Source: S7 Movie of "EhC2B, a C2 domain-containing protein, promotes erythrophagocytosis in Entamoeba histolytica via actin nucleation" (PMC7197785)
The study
The authors study EhC2B, a C2 domain-containing protein of the parasitic amoeba E. histolytica, its binding partners, its location in the amoeba and its part in the uptake of red blood cells. They also test in a cell-free assay whether the purified protein affects the assembly of actin.

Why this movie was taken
It is the buffer condition (no EhC2B added; label "Buffer") of a set of five movies; the others contain full-length MBP-EhC2B, its C2 domain alone (HisEhC2B121), mDia1 (positive control) or MBP. No cells are present. Purified rabbit muscle actin (0.1 µM) in a polymerization buffer mix is placed on a poly-L-lysine coated glass-bottom dish. White signal is Alexa568-labelled phalloidin (30 nM), which stains actin filaments. Single panel, TIRF microscopy, 60X objective with 1.5X zoom, one image per minute; printed clock from 0 to 30 minutes. Printed scale bar 10 µm.

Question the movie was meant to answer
What, if anything, happens to the phalloidin-labelled actin signal over time in buffer alone, and what do any labelled objects look like in number, size and shape?

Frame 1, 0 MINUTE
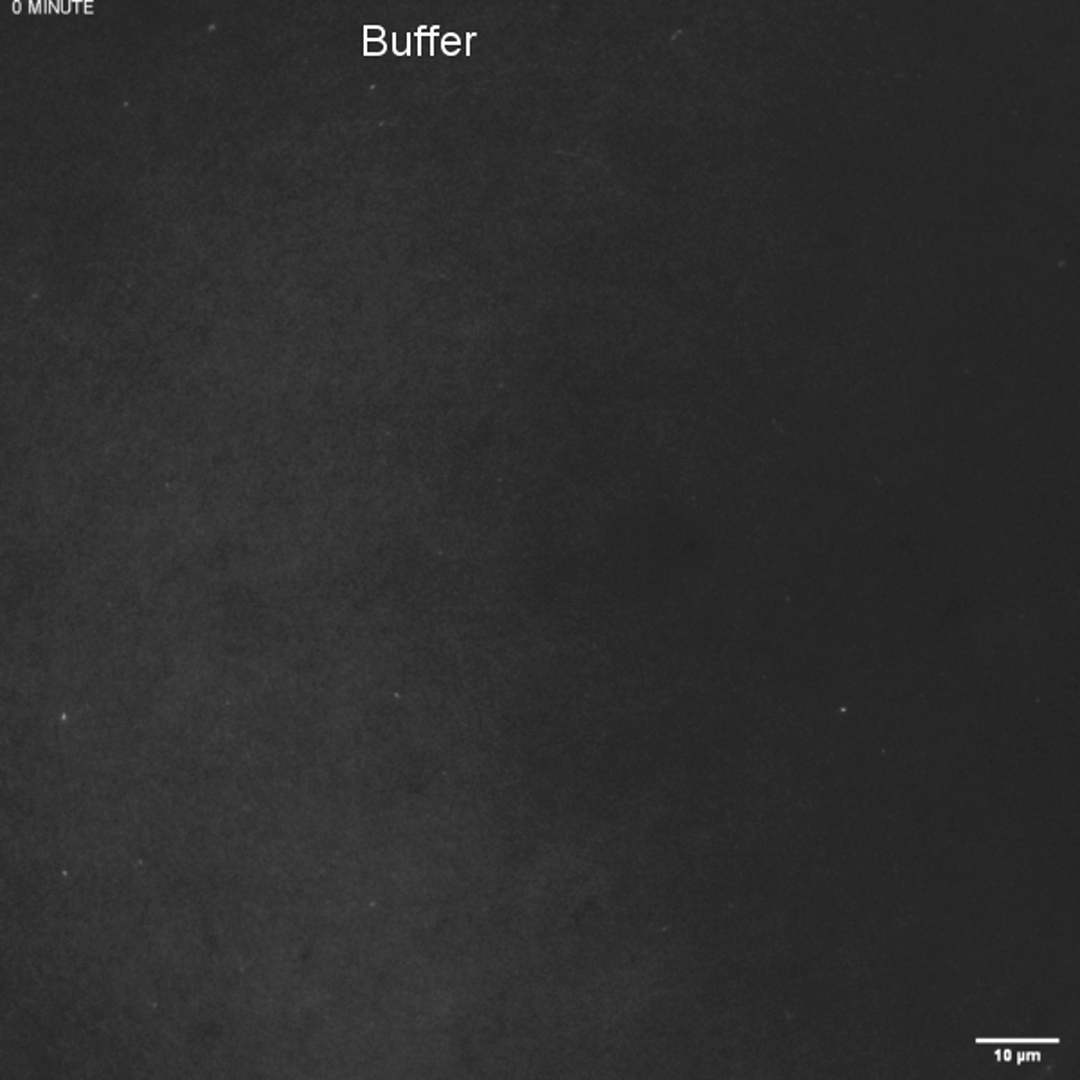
Purified muscle actin is the only protein at work here. In polymerizing salts, actin monomers must first come together as unstable dimers and trimers before a filament can elongate, mainly from its barbed end, and this nucleation step is slow. At 0.1 µM the actin sits close to the barbed-end critical concentration known from other work (about 0.12 µM, PMC4375888), so spontaneous assembly should be weak. Phalloidin is not a neutral reporter: it binds between subunits of F-actin, slows their loss and lowers the critical concentration, so even this control could form some filaments. The poly-L-lysine surface holds filaments by charge within the thin TIRF layer, and it may also help gather actin. With no EhC2B or formin present, the movie sets the baseline against which any added nucleating, elongating or stabilizing activity must be judged.

At the start, little actin is assembled on the glass. Phalloidin marks about two dozen scattered specks, most too small to resolve, over a diffuse haze that probably includes unbound probe. A few very faint, thin filaments are there too, the clearest already about 3 µm long near the top. These probably assembled before imaging began or came with the stock. The specks could be short filaments or seeds, but phalloidin or actin aggregates would look the same; growth over time would help tell them apart.

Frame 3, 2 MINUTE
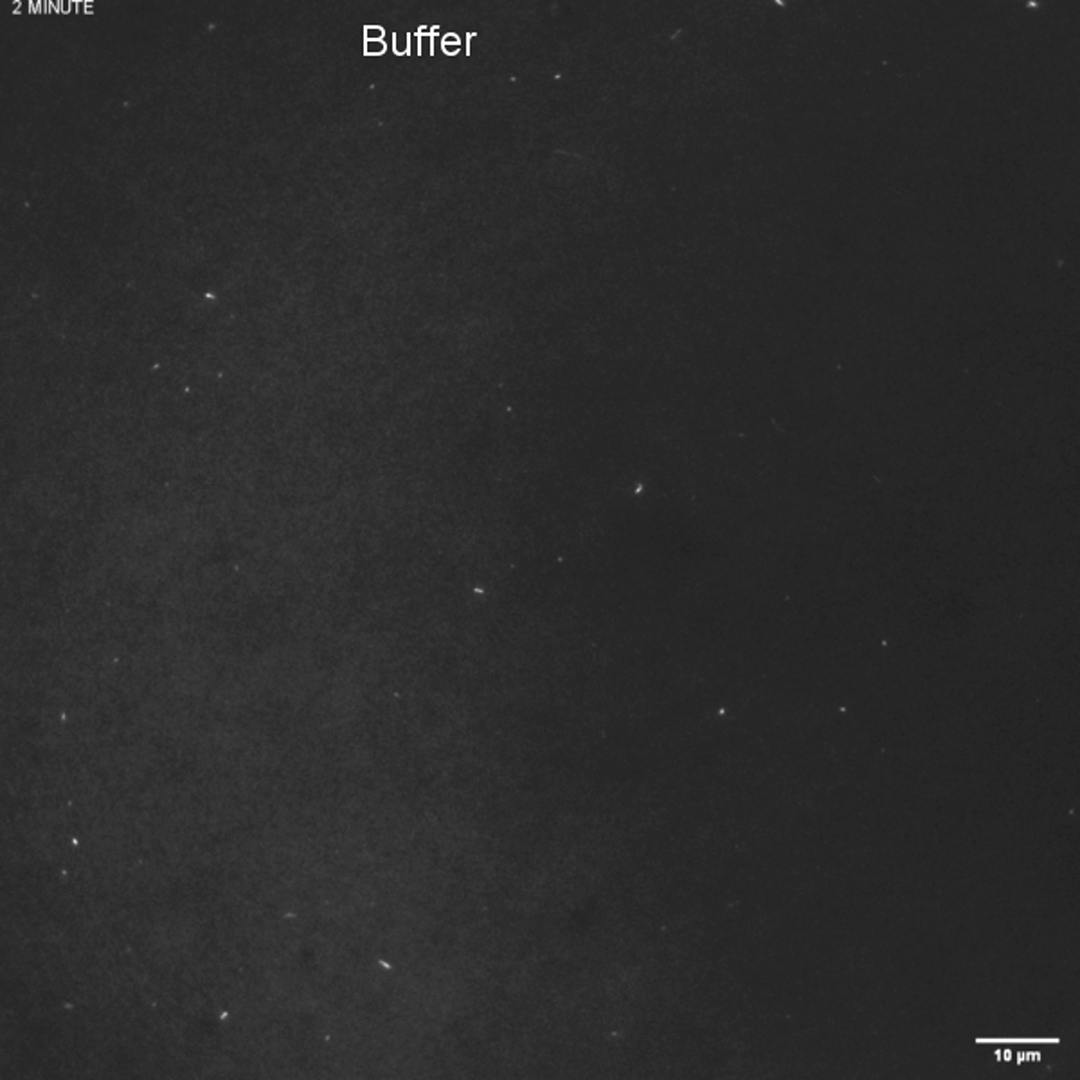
Short actin assemblies are accumulating on the glass, and they look more like objects landing from solution than filaments growing in place. Phalloidin marks about thirty new specks and short rods in two minutes, many of them faint, with the brightest rods arriving in the second minute. Those that were there at 0 or 1 minute mostly keep their position and do not visibly lengthen, so poly-L-lysine seems to hold them firmly.

Several newcomers are already 1-1.4 µm long when first seen, including at least four rods absent a minute earlier. Using published barbed-end rates (about 11.6 subunits per µM per second, PMC4375888), 0.1 µM actin with phalloidin suppressing subunit loss should add only about 0.2 µm per minute. These rods therefore probably assembled in the bulk, or were carried over as fragments in the actin stock, before being captured. Their elongated shape favours filaments or small bundles over phalloidin aggregates, though the round specks remain ambiguous. Rising number thus does not by itself measure nucleation.

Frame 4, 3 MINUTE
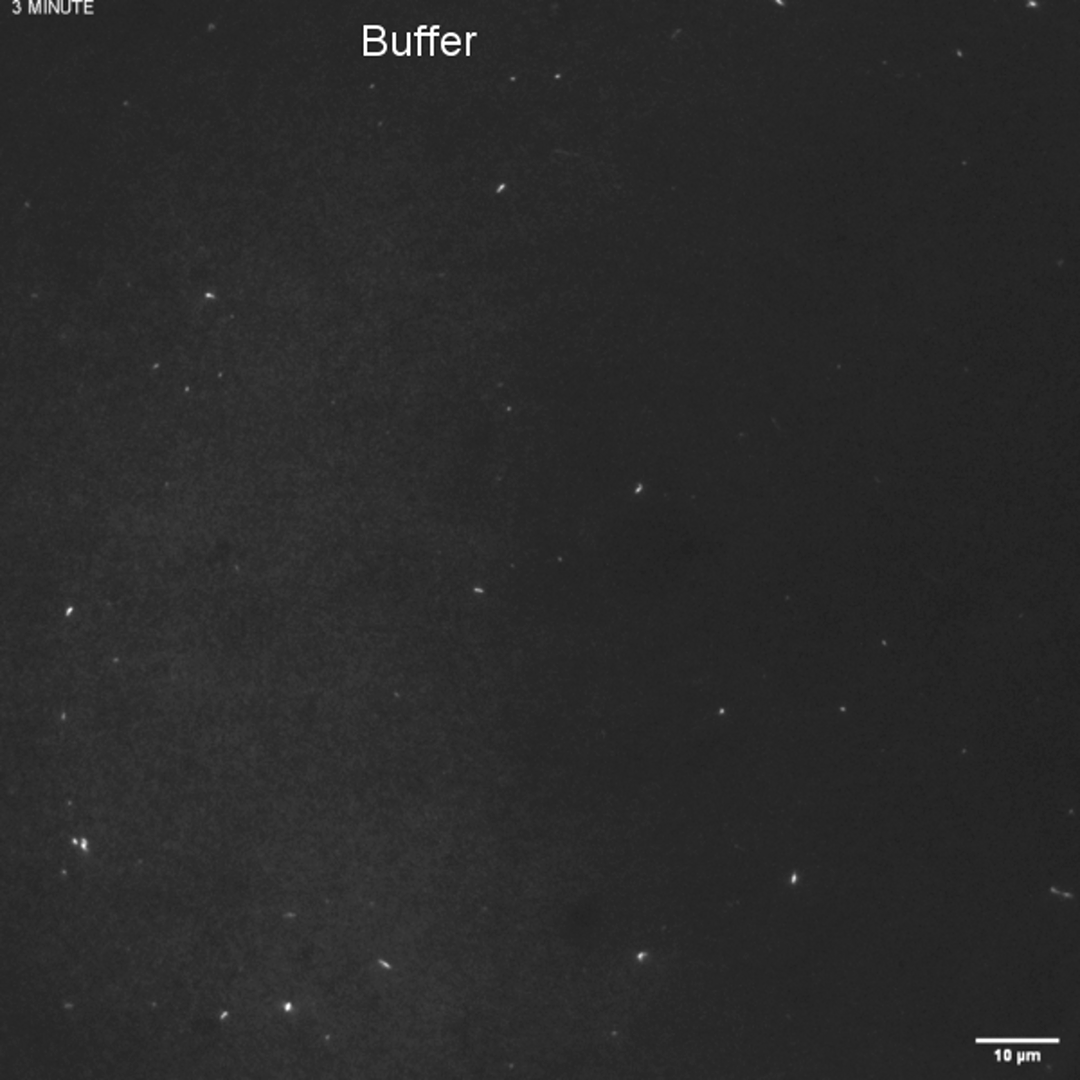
Actin assemblies keep arriving on the glass already formed, with little sign of growth in place. About seven bright, phalloidin-labelled specks and rods appear within this minute, plus a few faint ones. The longest, a slightly bent and uneven filament at the right edge, spans nearly 3 µm. Its absence a minute earlier would require elongation more than ten times the expected rate, so capture from solution is the better explanation.

Assemblies already bound hold their position and length. One newcomer, two-lobed and bright, sits about 1 µm from an older speck that did not move; chance landing probably explains this, and the lobes could be two short filaments or a small clump.

Most older assemblies also keep their brightness over this minute and none is lost, so phalloidin-bound F-actin is stable once held. Only a few of the earliest objects have dimmed, such as an elongated speck near the top; bleaching of its Alexa568-phalloidin is a likely cause, so this need not mean depolymerization.

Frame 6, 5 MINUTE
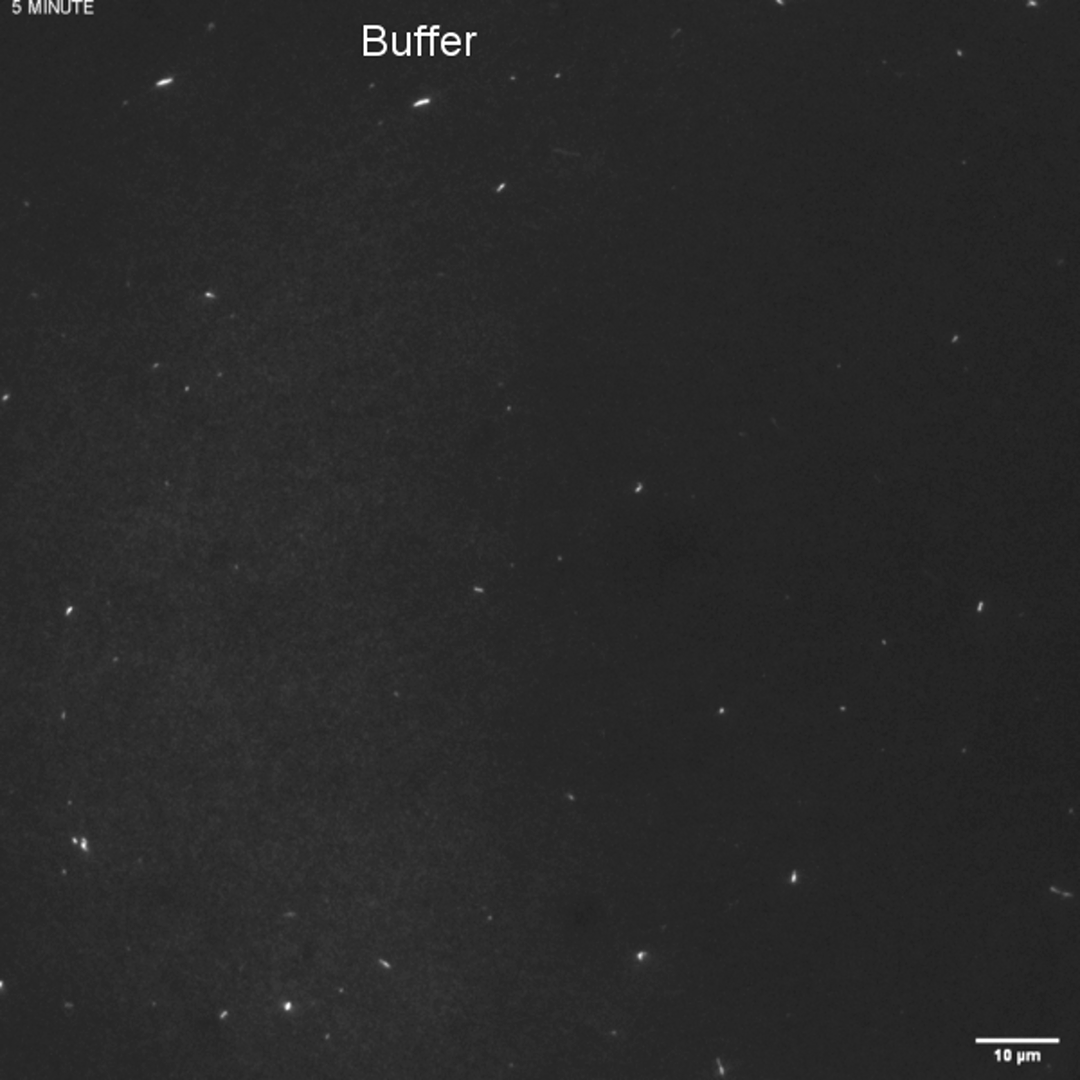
Preassembled actin keeps landing on the glass, and the supply shows no sign of accelerating. About seven phalloidin-labelled objects appear in the first minute and three in the second, numbers too small to call a decline. The two most conspicuous, one arriving in each minute near the top of the field, are straight rods about 2 µm long, and the first does not lengthen in the minute after landing.

These rods are several times brighter along their length than the longer, bent filament that landed earlier at the right edge. That filament has lost only about a tenth of its signal since landing, so bleaching cannot explain the difference. The rods may be small bundles of parallel filaments, although phalloidin below saturation also labels filaments unevenly in other work (PMC12305204). Polylysine is a known bundling agent for F-actin (PMC3506534), but the rods look compact from their first frame.

Assemblies already bound stay fixed and do not visibly extend, consistent with very slow elongation at this actin concentration. Older ones dim by about a tenth without clearly shortening, which favours bleaching over disassembly.

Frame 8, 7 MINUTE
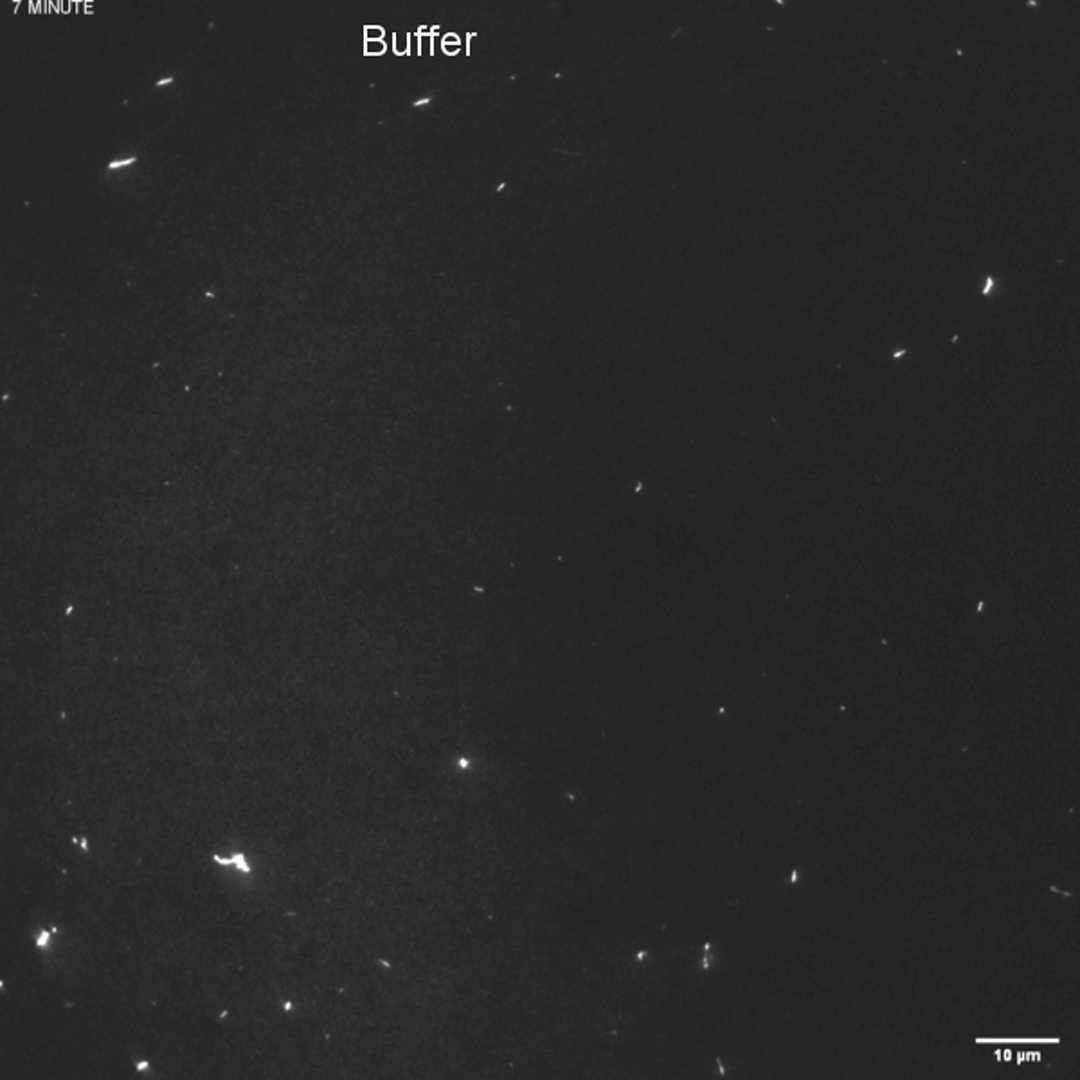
Actin is now reaching the glass in larger and more heavily labelled assemblies, so material has probably been joining in solution before capture. Six conspicuous objects appear in the first minute, including a rod about 3 µm long and a compact clump with a small satellite. In the second come a bright rod and an irregular, branched-looking mass nearly 5 µm across, on glass that was empty a minute before.

Strong phalloidin signal and a thick, kinked outline suggest many filaments bundled or tangled together, rather than one filament or an Arp2/3-type branch, since no such nucleator was added. End-to-end annealing and sticking could build such clusters; aggregates already in the stock that diffuse to the surface slowly would also arrive late.

One newcomer is a beaded line about 3 µm long, perhaps a filament labelled unevenly or held at only a few points. In its second minute its upper bead gains about half again as much signal and a faint spot appears beside it, while its length stays the same. A loosely held part settling into the TIRF layer, or a small captured piece, could do this. The other objects captured in the first minute keep their outlines, and older rods do not lengthen. Buffer alone therefore yields sizeable F-actin clusters, so clumps by themselves would not demonstrate EhC2B activity.

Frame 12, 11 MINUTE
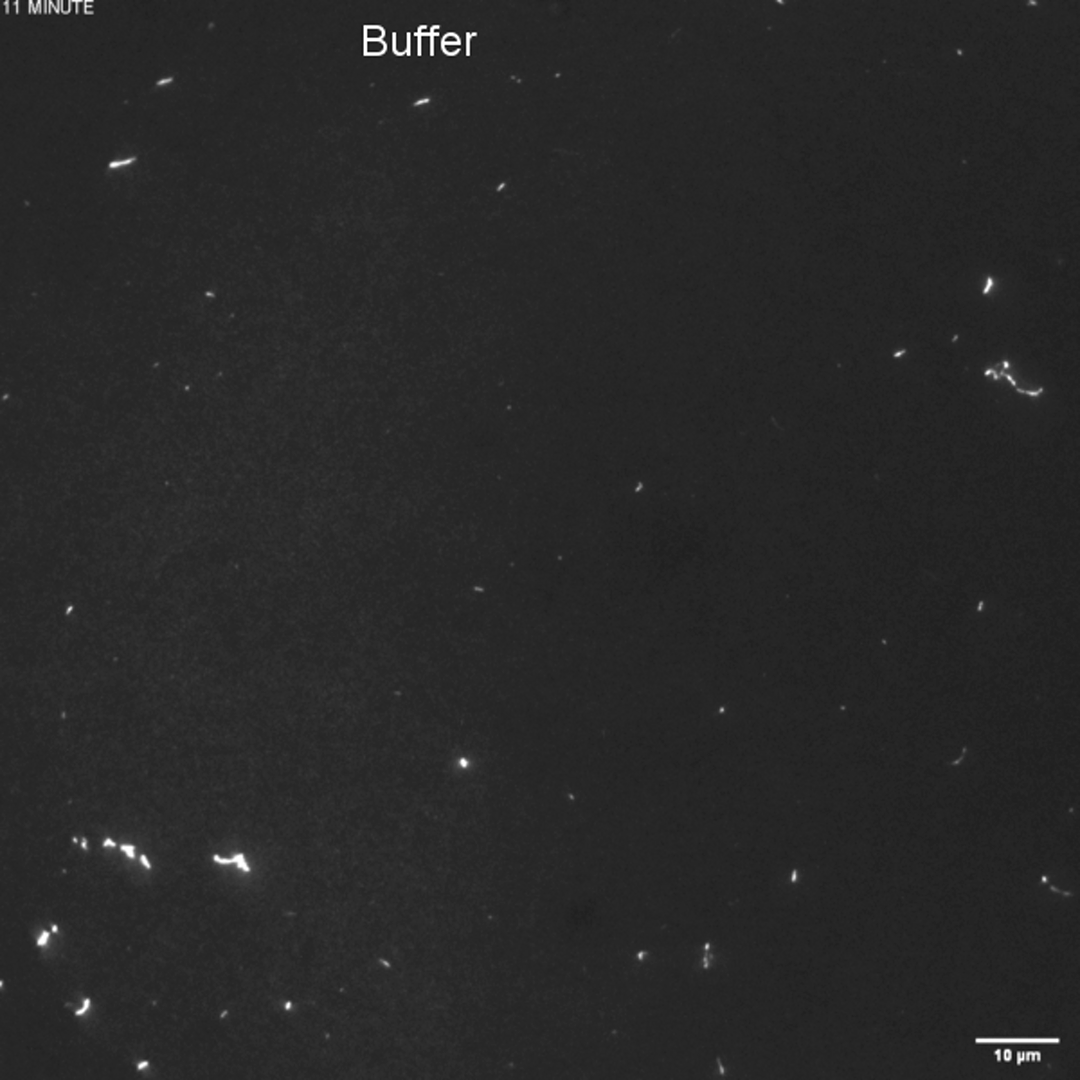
Fewer actin assemblies now reach the glass, but some of them are the largest so far, as expected if filaments keep joining in solution while small ones are used up, though the counts are low. About five phalloidin-labelled objects land over the first three minutes, and none clearly in the fourth.

A curved bundle about 2.5 µm long arrives first. Next comes a beaded, looping filament cluster spanning nearly 8 µm, then a faint, thin filament and a row of three bright clumps about 6.5 µm long. The three clumps appear within the same minute and lie in line, so they are probably one bundle that broke on capture or whose linking parts sit above the TIRF layer. The looping cluster, with its thin tail, looks like tangled filaments rather than amorphous precipitate.

Bound actin also gains material in single steps. A speck appears beside the end of the bent filament at the right edge by 8 minutes, and the satellite beside the clump at lower left brightens by about two thirds between 9 and 10 minutes. Both then stay steady, so they fit landing, joining or a part settling closer to the glass, not steady elongation. Other bound actin neither grows nor visibly disassembles.

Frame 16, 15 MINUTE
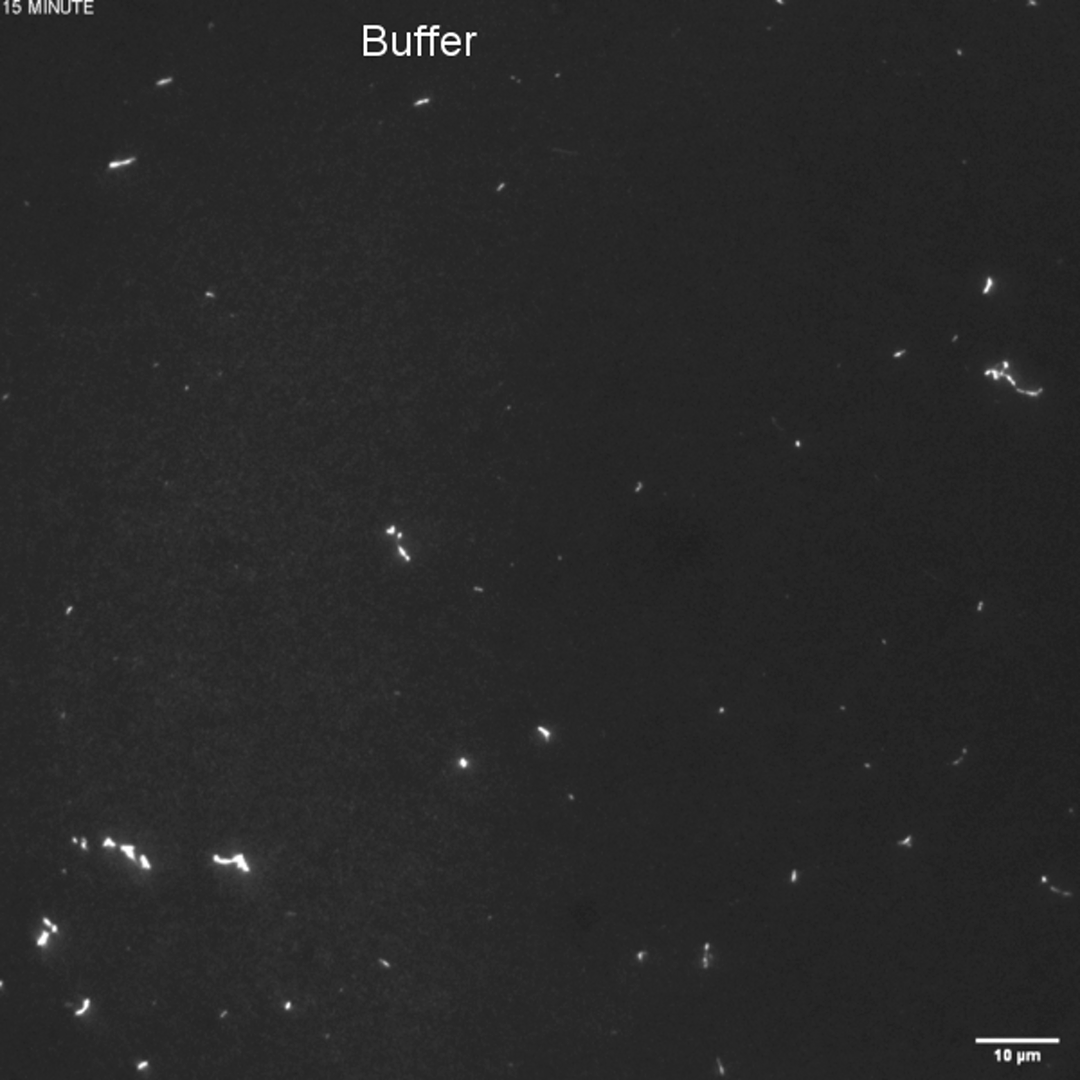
Preformed actin assemblies still reach the glass, but only about six phalloidin-labelled ones land in four minutes, against roughly seven per minute early on. With counts this low, the slowdown probably reflects depletion of the assemblies able to land, though fewer free binding sites on the poly-L-lysine could contribute.

No new object lands in the first minute, but the looping cluster changes: by 12 minutes a dim stretch within its loops brightens almost twofold and then holds, without any change in overall span. A strand settling into the TIRF layer is the likely cause, since the gap lay inside an assembly already held at both sides. A small wedge-shaped clump lands in the second minute. In the third come two specks and a broken line of bright pieces spanning about 4-5 µm. Those pieces appear together and then hold their spacing, like the earlier row of three clumps, so they are probably parts of one bundle or filament cluster.

In the last minute a bright rod just under 2 µm long lands, and a piece about 1 µm long joins the satellite beside the clump at lower left. Assemblies on the surface can thus change in single steps, by capture, sticking or settling, without steady subunit addition. Other bound actin neither lengthens nor visibly breaks down.

